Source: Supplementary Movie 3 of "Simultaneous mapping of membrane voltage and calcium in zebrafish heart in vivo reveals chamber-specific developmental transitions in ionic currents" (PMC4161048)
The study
The authors made transgenic zebrafish expressing CaViar, a fusion of the far-red voltage indicator Arch(D95N) and the green calcium indicator GCaMP5G, under the heart-specific cmlc2 promoter. They image voltage and calcium in the hearts of living embryos at several ages with a modified spinning disk confocal microscope.

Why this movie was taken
It shows electrical activity over the whole heart, in a fish of about 4 days (age inferred from the related figure and text). Contraction was stopped with blebbistatin; no ion channel blocker is mentioned. It is a computed surface, not a raw image: focal planes 5 µm apart, about 10 beats each, were aligned in time, averaged and combined. Colour represents voltage derived from Arch(D95N) fluorescence, which rises as the membrane depolarises; black to bright red appears to be low to high. Calcium is not shown. Single panel, chambers not labelled; the viewing angle appears to change. Printed clock 0 to 7.10 s; whether it is real or playback time is not stated. Scale bar 50 µm.

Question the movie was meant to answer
How does the electrical signal vary over the heart in space and time?

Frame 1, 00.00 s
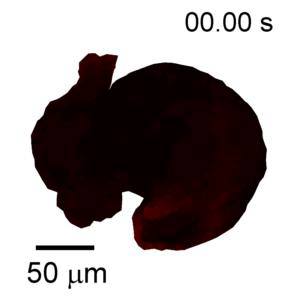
The embryonic zebrafish heart is a looped tube of two chambers, and here every cardiomyocyte carries the voltage sensor, since cmlc2 drives it in heart muscle only. Blebbistatin blocks myosin, so the cells can fire without shortening. In zebrafish generally, pacemaker cells at the venous inflow depolarise first. Current then passes through gap junctions across the thin atrium, slows at the atrioventricular canal so that the atrium can empty, and spreads through the ventricle toward the outflow. Sodium and calcium currents drive the upstroke, calcium current sustains the plateau, and potassium currents repolarise the cell. The movie asks where this wave begins, where it slows and how long each region stays depolarised.

The chambers are unlabelled, but the large rounded lobe with a tapering lower end is probably the atrium with its inflow, and the smaller lobe with an upward neck is probably the ventricle with its outflow. Most of the myocardium is now near rest, as low Arch signal over both lobes shows. Cells at the tapering end of the large lobe are modestly higher, which could be early pacemaker depolarisation, incomplete recovery from the previous beat, or uneven baseline in this averaged reconstruction. Later frames should separate these.

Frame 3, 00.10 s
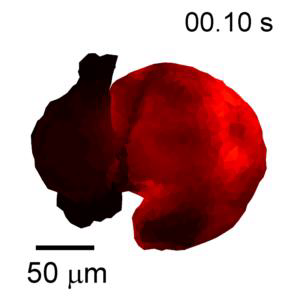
The atrium has fired while the ventricle stays close to rest, which supports the chamber assignment and a beat that starts at the venous inflow. Cells at the tapering end, already slightly depolarised, rose further as Arch signal climbed across the broad atrial face. The outer rim and the strip bordering the ventricle followed slightly later, although imperfect alignment of focal planes could exaggerate the rim's delay. The early inflow signal therefore now looks more like pacemaker depolarisation than leftover plateau, though a dark patch there stays low, perhaps because the sensor signal is weak.

Rapid spread fits gap junctions passing current from cell to cell, each opening its own inward-current channels; in other work at this age, calcium current drives the atrial upstroke and sodium current the ventricular one (PMC8733579). The stronger signal along the outer wall need not mean larger action potentials, since sensor level and background also matter.

The outflow neck fell from its faint initial level, probably finishing the previous beat's repolarisation. The ventricle's quiet state is consistent with delay at the atrioventricular canal. The weak line where the chambers meet is poorer evidence, since it may be only a groove between abutting walls.

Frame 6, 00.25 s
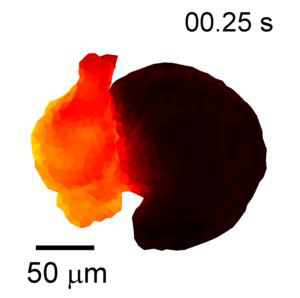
The impulse has crossed into the ventricle, which now holds its plateau while the atrium has returned to rest. Most of the ventricular body's rise came within one 0.05 s clock step, while the atrium was still partly depolarised. The outflow neck rose last, so excitation travelled toward the exit, as ejection would require. Patchy timing in the lower bulge may reflect imperfect alignment of focal planes.

Atrial cells repolarised almost together, falling through half-maximum near 0.18 s and close to rest by 0.20 s, so their action potential is short. Their potassium currents probably overcome inward current sooner, whereas inward current lasts longer in the ventricle. L-type calcium current is an obvious candidate, yet blocking it in zebrafish larvae lengthened ventricular action potentials (PMC8733579), so its role here is unsettled. The ventricle's higher Arch signal need not mean a larger voltage swing.

The strip bordering the ventricle keeps some signal after the rest of the atrium recovers. Its time course resembles atrium and ventricle added together, and it fades smoothly away from the ventricle, so blurred ventricular light is the simplest explanation. Slowly repolarising atrioventricular canal cells are possible but not needed.

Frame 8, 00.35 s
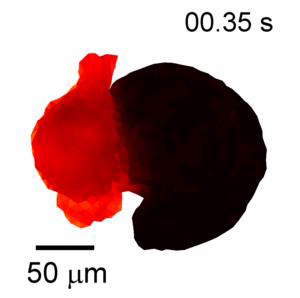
The ventricle is leaving its plateau and repolarising, probably because inward current is failing while delayed potassium currents, including hERG-type current, take over; blocking that current lengthens action potentials in zebrafish larvae (PMC8733579). Arch signal in the ventricular body sagged slightly by 0.30 s, then fell steeply to 0.35 s, the slow-then-fast profile expected of a plateau action potential. The outflow neck was still rising at its tip at 0.30 s and now stays above the body, so the cells that fired last are also recovering late. The lower bulge also stays above the body and fired about 0.03 s after it, so late activation can account for its late recovery without longer action potentials, although imperfect plane alignment could contribute. The outer rim stays brighter mainly because its signal was higher throughout the plateau.

The strip bordering the atrium faded progressively. Its upper part, with the most atrial signal, dimmed first, and its lower part fell with the ventricle, as expected if ventricular light is blurred over atrial wall. The atrium stays at rest, with no new beat yet.

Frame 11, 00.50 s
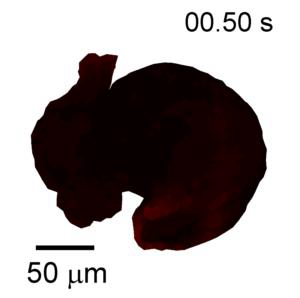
The next beat is starting at the venous inflow as the ventricle finishes repolarising. Arch signal at the atrium's tapering end was low through 0.40 s, barely lifted at 0.45 s and rose clearly by 0.50 s. Because these cells recovered first and then rose, the similar signal at clock zero was early depolarisation, not leftover plateau. Pacemaker cells probably drive it, through HCN and calcium currents. The neighbouring atrial wall has begun to rise more weakly, as expected if current is already spreading through gap junctions. The dark patch remains low.

The ventricular body fell most steeply up to 0.40 s, then settled slowly, as potassium currents probably brought it toward rest. The lower bulge lagged but has now caught up, while a trace persists in the outflow neck, the last region to fire. The strip at the junction faded along with the ventricular body, with no tail of its own.

The image is identical to that at clock zero, so the movie is replaying one averaged beat rather than showing a second one. The averaged beat lasts 0.5 s, or 120 beats per minute if the clock is real. Its end joins its start smoothly, as a complete cycle would. Real beats would differ slightly, so regularity cannot be judged here.

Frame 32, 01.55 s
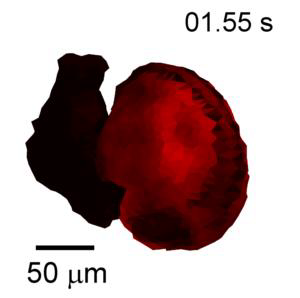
The atrium is again firing ahead of a resting ventricle, at the same stage as at 1.05 s. This is the same averaged 0.5 s beat seen from a new angle, so it shows more of the route but says nothing about how steady the heart is.

The turned view exposes the junction between the chambers and opens a cleft between their upper walls, so the two chambers connect only over part of their shared border. At 1.10 s a small patch at the junction and the adjoining ventricular body have faint Arch signal, while the lower bulge and outflow neck are dark. Current therefore probably enters near the atrium-facing side and spreads both ways, though blurred atrial light could contribute to the patch.

Recovery roughly mirrors this: the body repolarises ahead of the bulge and neck. The ventricular edge facing the atrium also stays high late, but its plateau was brighter from the start, so this need not mean longer action potentials there.

At 1.55 s the outermost atrial rim is already depolarised beyond a jagged low band, suggesting a plane-alignment seam rather than delayed conduction.

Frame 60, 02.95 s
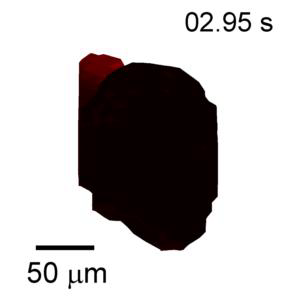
The atrium rests while the outflow neck finishes repolarising, the same stage of the replayed beat as at 2.45 s. The inflow has not yet visibly begun its next depolarisation.

The turned view brings another atrial face forward. By 2.60 s this face had fired, while only a weak rise appeared in the ventricle beside it. The ventricular body followed by 2.65 s and the neck rose mostly between 2.65 and 2.75 s. The body had mostly recovered by 2.90 s, when the neck was still depolarised. The neck crosses half-maximum about 0.07 s after the body on the way up and about 0.05 s after it on the way down. Its late recovery therefore reflects late activation, probably from slower coupling or longer path, and not a longer action potential.

On this face, the atrial margin beside the ventricle rose first and had dimmed by 2.65 s, before the outer wall. Timing shifted at both ends means action potentials of similar length fired in sequence, unless plane alignment created the shift. This margin shows no prolonged signal.

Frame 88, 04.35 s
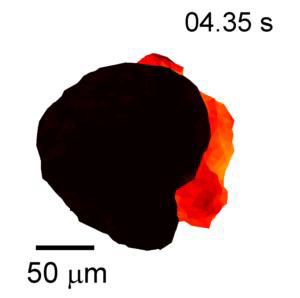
The ventricle is late in its plateau over a resting atrium, the same stage of the replayed beat as at 3.85 s. The ventricular body is beginning to repolarise from its 4.30 s level, while the late-firing outflow neck stays high.

The turned view brings the broad atrial wall forward. This wall went from rest at 4.00 s to full depolarisation by 4.10 s and was quiet again by 4.30 s. The ventricle was barely lifted at 4.10 s, rose strongly by 4.15 s and outlasted the atrium. The roughly 0.1 s between the half-rises of the two chambers fits slow conduction through the canal. In other work, zebrafish canal cells express connexins that form low-conductance junctions (PMC8558220), and blocking L-type calcium current disrupts atrioventricular conduction (PMC8733579), so weak coupling and calcium current are both likely causes here. The ventricle's longer depolarisation shows that its inward and outward currents balance for longer, though the movie cannot say which channels do this.

At 4.05 s the ventricle-facing atrium led, but parallel, jagged bands cross the outer wall, as misaligned focal planes would produce, so spread within this wall cannot be timed. At 4.20 s it fades almost together.

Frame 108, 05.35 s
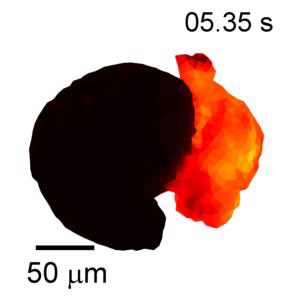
The ventricle is again in its plateau over a resting atrium, the same stage of the replayed beat as at 4.85 s, and the turned view now shows more of the crossing between chambers.

The atrium was near rest at 5.00 s, with only a faint lift at its inflow tip, and was fully depolarised by 5.10 s. By then the mid-ventricular body and a few patches at the junction had lifted slightly. At 5.15 s a depolarised band joined the junction to the body, while the outer rim and outflow neck stayed low. Ventricle at the junction crosses half-maximum about 0.03 s before the mid-body, and the neck tip about 0.1 s after the junction. That supports entry on the atrium-facing side, with current then spreading outward. Blurred atrial light could make the junction look a little too early.

As the atrium recovered from 5.20 s, only its margin at the junction stayed up. That margin carries a mixture of the atrial and ventricular time courses, so ventricular light spilling over it explains this more simply than slowly repolarising canal cells.

The centre of the lower bulge stays weaker than its surroundings even at peak, probably from weak sensor signal, and it also rises about 0.02 s after the mid-body.

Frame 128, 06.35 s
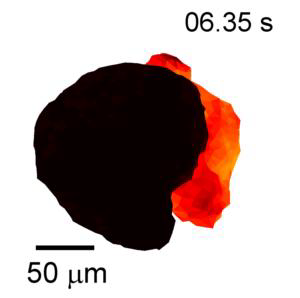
The ventricle is still depolarised over a resting atrium, the same late-plateau stage of the replayed beat as at 5.85 s.

The turned heart now hides much of the ventricle and the canal. At 6.10 s the atrium was fully depolarised, including its margin at the junction, while ventricular signal was only faint. By 6.15 s the ventricular body and a band reaching the junction had fired, with the outflow neck still quiet, again placing entry on the atrium-facing side.

The lower bulge was patchy at 6.15 s and filled in by 6.20 s, so it fires slightly late as well as showing weaker signal. At 5.90 s it looked as dim as the body, but its peak is only about half as high. Relative to that peak it recovers slightly later, so its action potential lasts about as long as the body's.

The atrial wall recovers almost together, and no prolonged signal remains along its visible edge. Where the ventricle lies farther from the atrial edge in this view, the late atrial signal is absent, as expected if it is blurred ventricular light.

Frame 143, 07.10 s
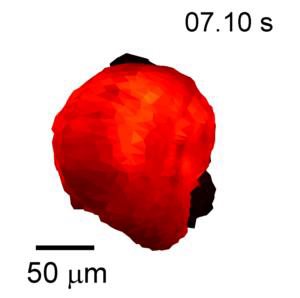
The atrium has fired again while the visible ventricle rests, the same stage of the replayed beat as at 6.60 s. The inflow tip lifted faintly at 7.00 s, and by 7.05 s the lower and ventricle-facing atrium led, fitting pacemaker current spreading through gap junctions. A jagged low band again separated this region from an already depolarised rim. Some outer-wall patches also faded last at 6.70 s, a shift at both ends that late firing or plane misalignment could explain.

In the preceding cycle, the ventricular body fired by 6.65 s, then the neck. The body was repolarising by 6.85 s and low by 6.90 s. At half-maximum the ventricle stays depolarised for about 0.23 s and the atrium for about 0.14 s, roughly 1.6 times as long. Such a plateau gives ventricular cells a longer refractory period and more time for calcium entry, though which currents hold it is not shown.

The lower bulge was weaker than the body at 6.80 s and fell alongside it, as expected from action potentials of similar length with weaker sensor signal.

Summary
The embryonic heart fires in a fixed order: inflow, atrium, atrioventricular junction, ventricle, outflow. Arch signal rises at the inflow tip first (0.45-0.50 s), probably from pacemaker current, and spreads across the atrium by 0.10 s of the cycle, as gap-junction coupling would allow. The ventricle stays near rest, then its body fires roughly 0.1 s after the atrium (4.10-4.15 s), consistent with slow junctional conduction that would let the atrium empty. The outflow neck fires last (2.65-2.75 s). Atrial cells repolarise by about 0.20 s. Ventricular cells hold a plateau and repolarise from 0.30 to 0.50 s, probably as potassium currents take over. In other work at this age, calcium current drives the atrial upstroke and sodium current the ventricular one (PMC8733579); the movie does not report currents. The movie replays a single averaged 0.5 s beat: the image at 0.50 s is identical to that at clock zero. The view turns until about 5.45 s, then swings back to the starting face by 10.40 s. When views and stages of the beat coincide on the return, the images are identical (1.20 and 9.70 s). The kymograph's regular bands, narrower over the atrium and wider over the ventricle, show chamber differences, not a steady rhythm.

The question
The movie answers partly. It clearly shows order and chamber differences: the atrium depolarises before the ventricle (0.10, 1.55 and 7.10 s), and the ventricle remains depolarised after the atrium rests (0.25, 0.35 and 5.35 s). At half-maximum the ventricle stays up for about 0.23 s and the atrium for about 0.14 s, roughly 1.6 times as long. It also supports an inflow start (0.50 s), junctional delay (4.10-4.15 s), entry on the atrium-facing side of the ventricle (5.10-5.15 s) and late outflow activation (2.65-2.75 s). Conduction within each chamber is poorly resolved, because 0.05 s steps are coarse and jagged bands suggest misaligned planes. Signal height cannot be read as action-potential size. Beat-to-beat variation is averaged out, so later cycles add viewing angles, not evidence of regularity, and absolute times depend on an unconfirmed clock.

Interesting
The atrial margin at the junction seems to stay depolarised after the atrial wall recovers (0.25-0.35 s, 5.20-5.35 s), but this is probably blurred ventricular light. Its time course is close to atrium plus ventricle, and it fades with distance from the ventricle. In the study's single-plane movie, probably of the same heart, ventricular signal spills into the lumen, and the lower lip of the canal recovers almost with the atrium. Confidence is moderate. Fast imaging with a canal marker, or microelectrode recording, would test whether canal cells add anything.

Within the ventricle, recovery follows activation. The outflow neck and, less strongly, the lower bulge fire and recover late by similar amounts (2.65-2.90 s, 6.15-6.20 s), so action potentials last about as long everywhere. This suggests slower coupling or a longer path to the neck. Confidence is moderate. Activation and duration maps at higher frame rate, with connexin staining or gap-junction block, would test it.

A patch near the inflow stays low while its neighbours depolarise (0.10 s, 1.55 s). In the single-plane movie the atrial wall is interrupted near here, beside the strip that depolarises first, so the surface may stretch over the venous opening. Zebrafish Isl1 pacemaker cells form a ring at this junction and express little myl7, the gene also called cmlc2 (shown in adults, PMC3473062), so weakly labelled pacemaker cells are another possibility. Confidence is low. Raw Arch brightness, an Isl1 marker and the unshown GCaMP5G signal could distinguish them.

